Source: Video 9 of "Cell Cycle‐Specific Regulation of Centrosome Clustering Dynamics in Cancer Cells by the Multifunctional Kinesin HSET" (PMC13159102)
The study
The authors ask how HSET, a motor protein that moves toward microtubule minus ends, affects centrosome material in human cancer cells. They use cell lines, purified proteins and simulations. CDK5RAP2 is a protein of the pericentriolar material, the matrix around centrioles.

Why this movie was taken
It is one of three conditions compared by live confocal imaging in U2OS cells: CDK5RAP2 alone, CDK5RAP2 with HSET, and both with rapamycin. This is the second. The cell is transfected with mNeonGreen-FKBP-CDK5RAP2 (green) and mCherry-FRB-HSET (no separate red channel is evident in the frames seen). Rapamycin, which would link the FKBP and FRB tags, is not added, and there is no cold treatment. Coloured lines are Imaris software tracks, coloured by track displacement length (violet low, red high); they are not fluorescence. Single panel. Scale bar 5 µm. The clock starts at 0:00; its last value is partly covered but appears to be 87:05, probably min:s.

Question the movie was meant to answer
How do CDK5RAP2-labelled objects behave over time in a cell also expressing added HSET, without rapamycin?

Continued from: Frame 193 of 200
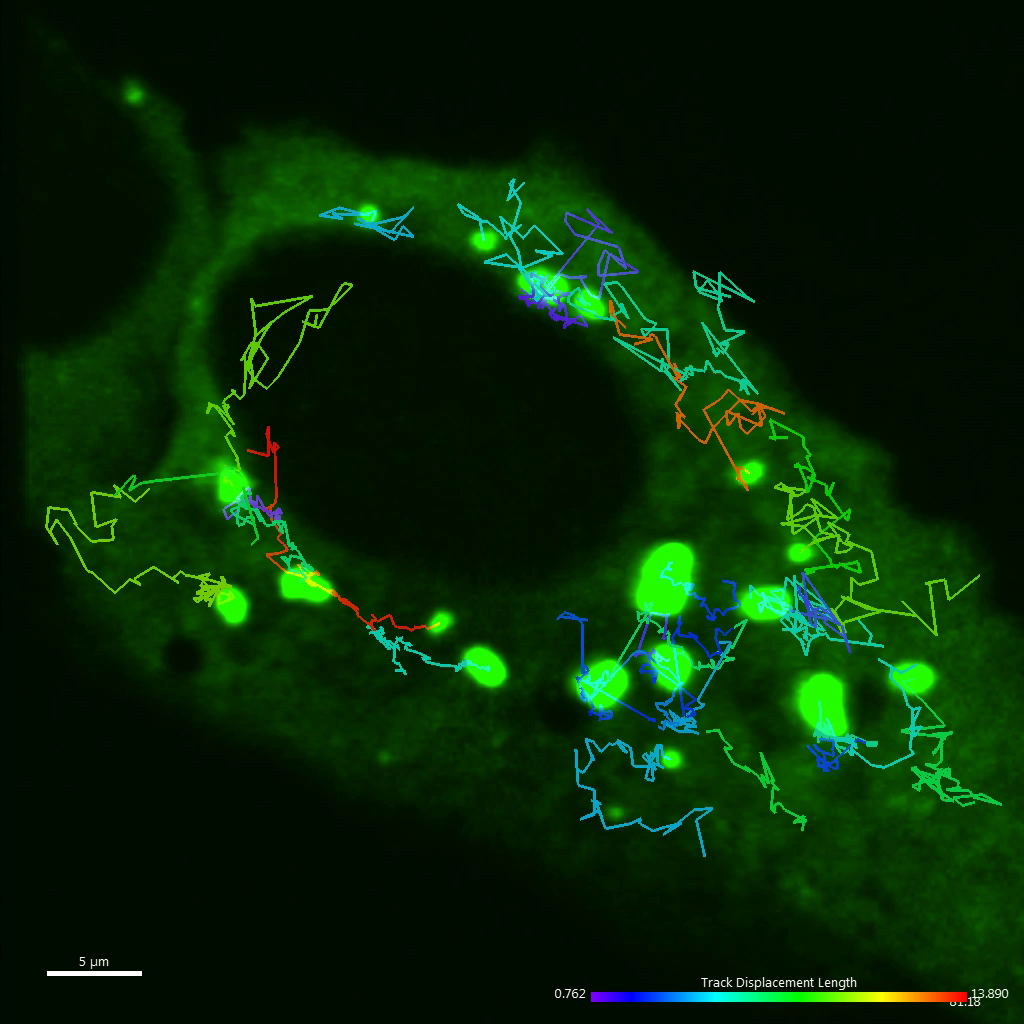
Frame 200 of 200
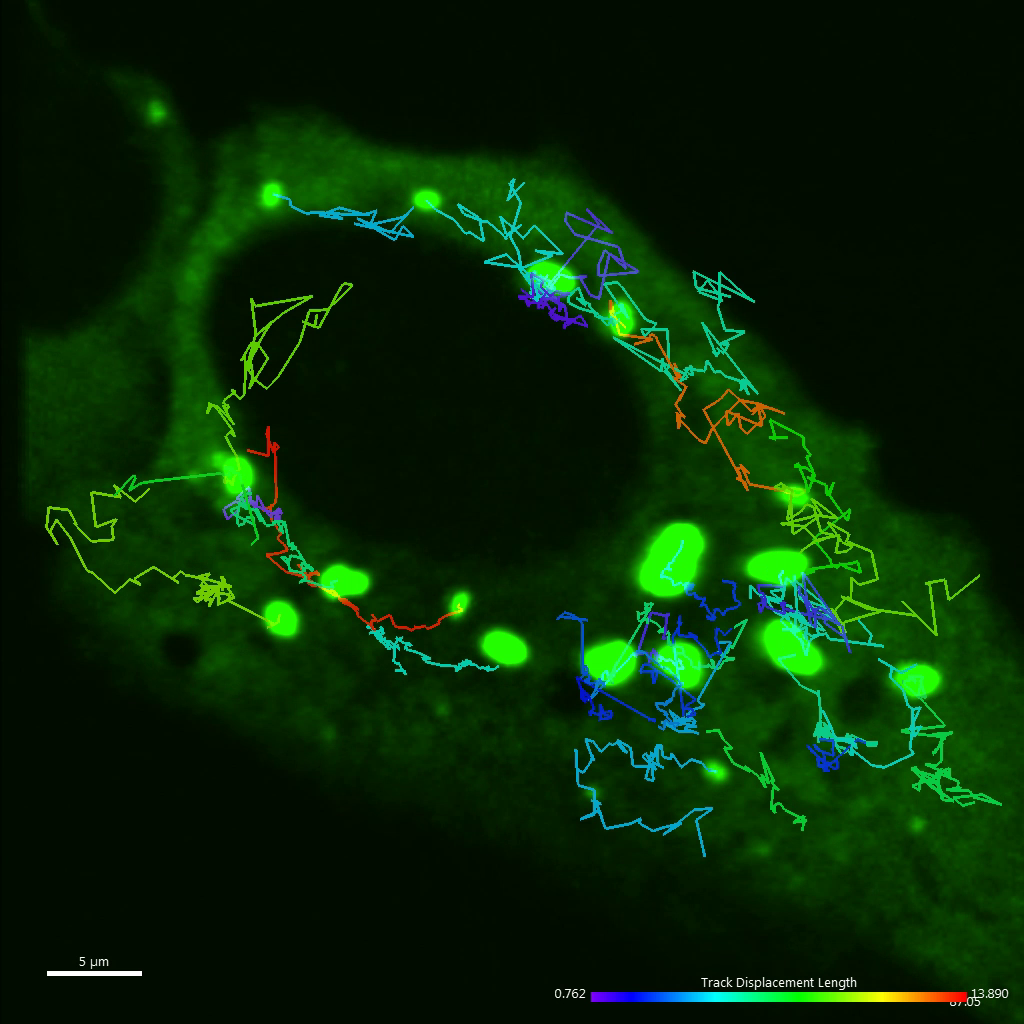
The CDK5RAP2 bodies end the recording gathered locally but not united: about seventeen remain at 87:05, which the replay now reaches again. To the right of the mass, a small body crosses roughly 3 µm to a medium one within about a minute, and the joined body then smooths into a spindle. Capture is fast but mixing seems slow, as expected if motors bring gel-like material together.

The large vacuole-side body moves about 3.3 µm inward, cutting its distance to the mass from 10.6 to 7.9 µm. Left of the nucleus, two bodies advance 2–2.6 µm the same way. Both nearby vacuoles barely move, so transport is likelier than bulk drift.

Above the nucleus the opposite happens: two small bodies travel about 5 and 4 µm away from the mass's side, and the necked pair reopens to about 4 µm. Without enforced HSET binding, forces on these bodies probably stay intermittent and opposed. HSET's own contribution needs the CDK5RAP2-alone and rapamycin conditions.

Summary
Overexpressed CDK5RAP2 forms many bodies in this interphase U2OS cell, probably mostly ectopic assemblies without centrioles. CDK5RAP2 recruits and activates γ-tubulin complexes, and its purified scaffolds grow microtubule asters (PMC12273628), so the bodies may nucleate or hold microtubules that HSET or dynein can pull on. At 0:00 well over a dozen bodies lie scattered around the nucleus, the largest on one side.

Over 87 min they approach, touch, part and swap partners. Some joins last: two dots near the vacuole by about 48:21, and a cluster above the nucleus from 40:55. Other contacts fail, including the necked pair above the nucleus, touching at 71:36 and separate by 79:58, and the body that pressed on the mass at about 63–66 min. The two-lobed mass stays elongated for about 70 min, then shortens within minutes of that release, more like tilting or recoil than slow rounding.

Several bodies move gradually toward the mass's side, so their root-mean-square spread shrinks from about 16 to 14 µm, while the cell's imaged area also shrinks by about a tenth. Their combined bright area rises by about a quarter in the first 50 min, by recruitment of cytosolic CDK5RAP2 or by settling into the imaged depth. About seventeen bright bodies remain separate at 87:05. The tracked second half replays the same recording.

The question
With added HSET but no rapamycin, CDK5RAP2 bodies are mobile, gather locally and sometimes join, but do not collapse into one cluster. Contacts are often reversible. Bodies under about 2.5 µm² move with some three times the mean squared displacement of larger ones over ten minutes.

The movie answers the descriptive question fairly clearly for one cell: frames 1, 45, 92 and 200 show persistent separate bodies, frames 45–55 show joining, and frames 83–92 show a failed contact. Frames 147–200 show stop-and-go paths, though some track segments link different bodies.

The companion movies, one cell each, give context. With CDK5RAP2 alone, bodies move less and do not converge over about 51 min (spread about 11 to 13 µm). With HSET and rapamycin, almost all material collects into one cluster within 87 min (spread about 15 to 4 µm). Forced attachment thus goes with strong clustering, and added HSET alone with at most modest gathering. HSET's tail also binds CDK5RAP2 naturally (PMC4802056), so this condition is not free of attachment. Neither HSET nor microtubules are visible here, and more cells are needed.

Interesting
First, joined bodies often stay elongated. The body below the mass had not rounded after half an hour, and the cluster above the nucleus looked nearly round at 50:13 but elongated again later. This could mean gel-like material or adhesion without mixing. Confidence is moderate, since turning changes the outline. Photobleaching recovery and volumetric imaging of contacts would test it.

Second, several long paths follow the nuclear rim, including one with a net displacement of about 13.9 µm. Perinuclear microtubules or motors at the nuclear envelope might guide the bodies, but confined cytoplasm could too. Confidence is low to moderate. Imaging microtubules, then depolymerising them or disrupting nuclear-envelope dynein anchoring, would separate these.

Third, individual runs are fast, yet pooled motion is close to random: mean squared displacement grows nearly in proportion to time (exponent about 0.9), against about 1.5 in the rapamycin movie. Frequent reversals by opposing motors could average out this way, but so could active stirring of the cytoplasm. Confidence is moderate for some active transport and low for which motors act. Faster imaging with dynein inhibition, kinesin-1 depletion or a motor-dead HSET would test it.

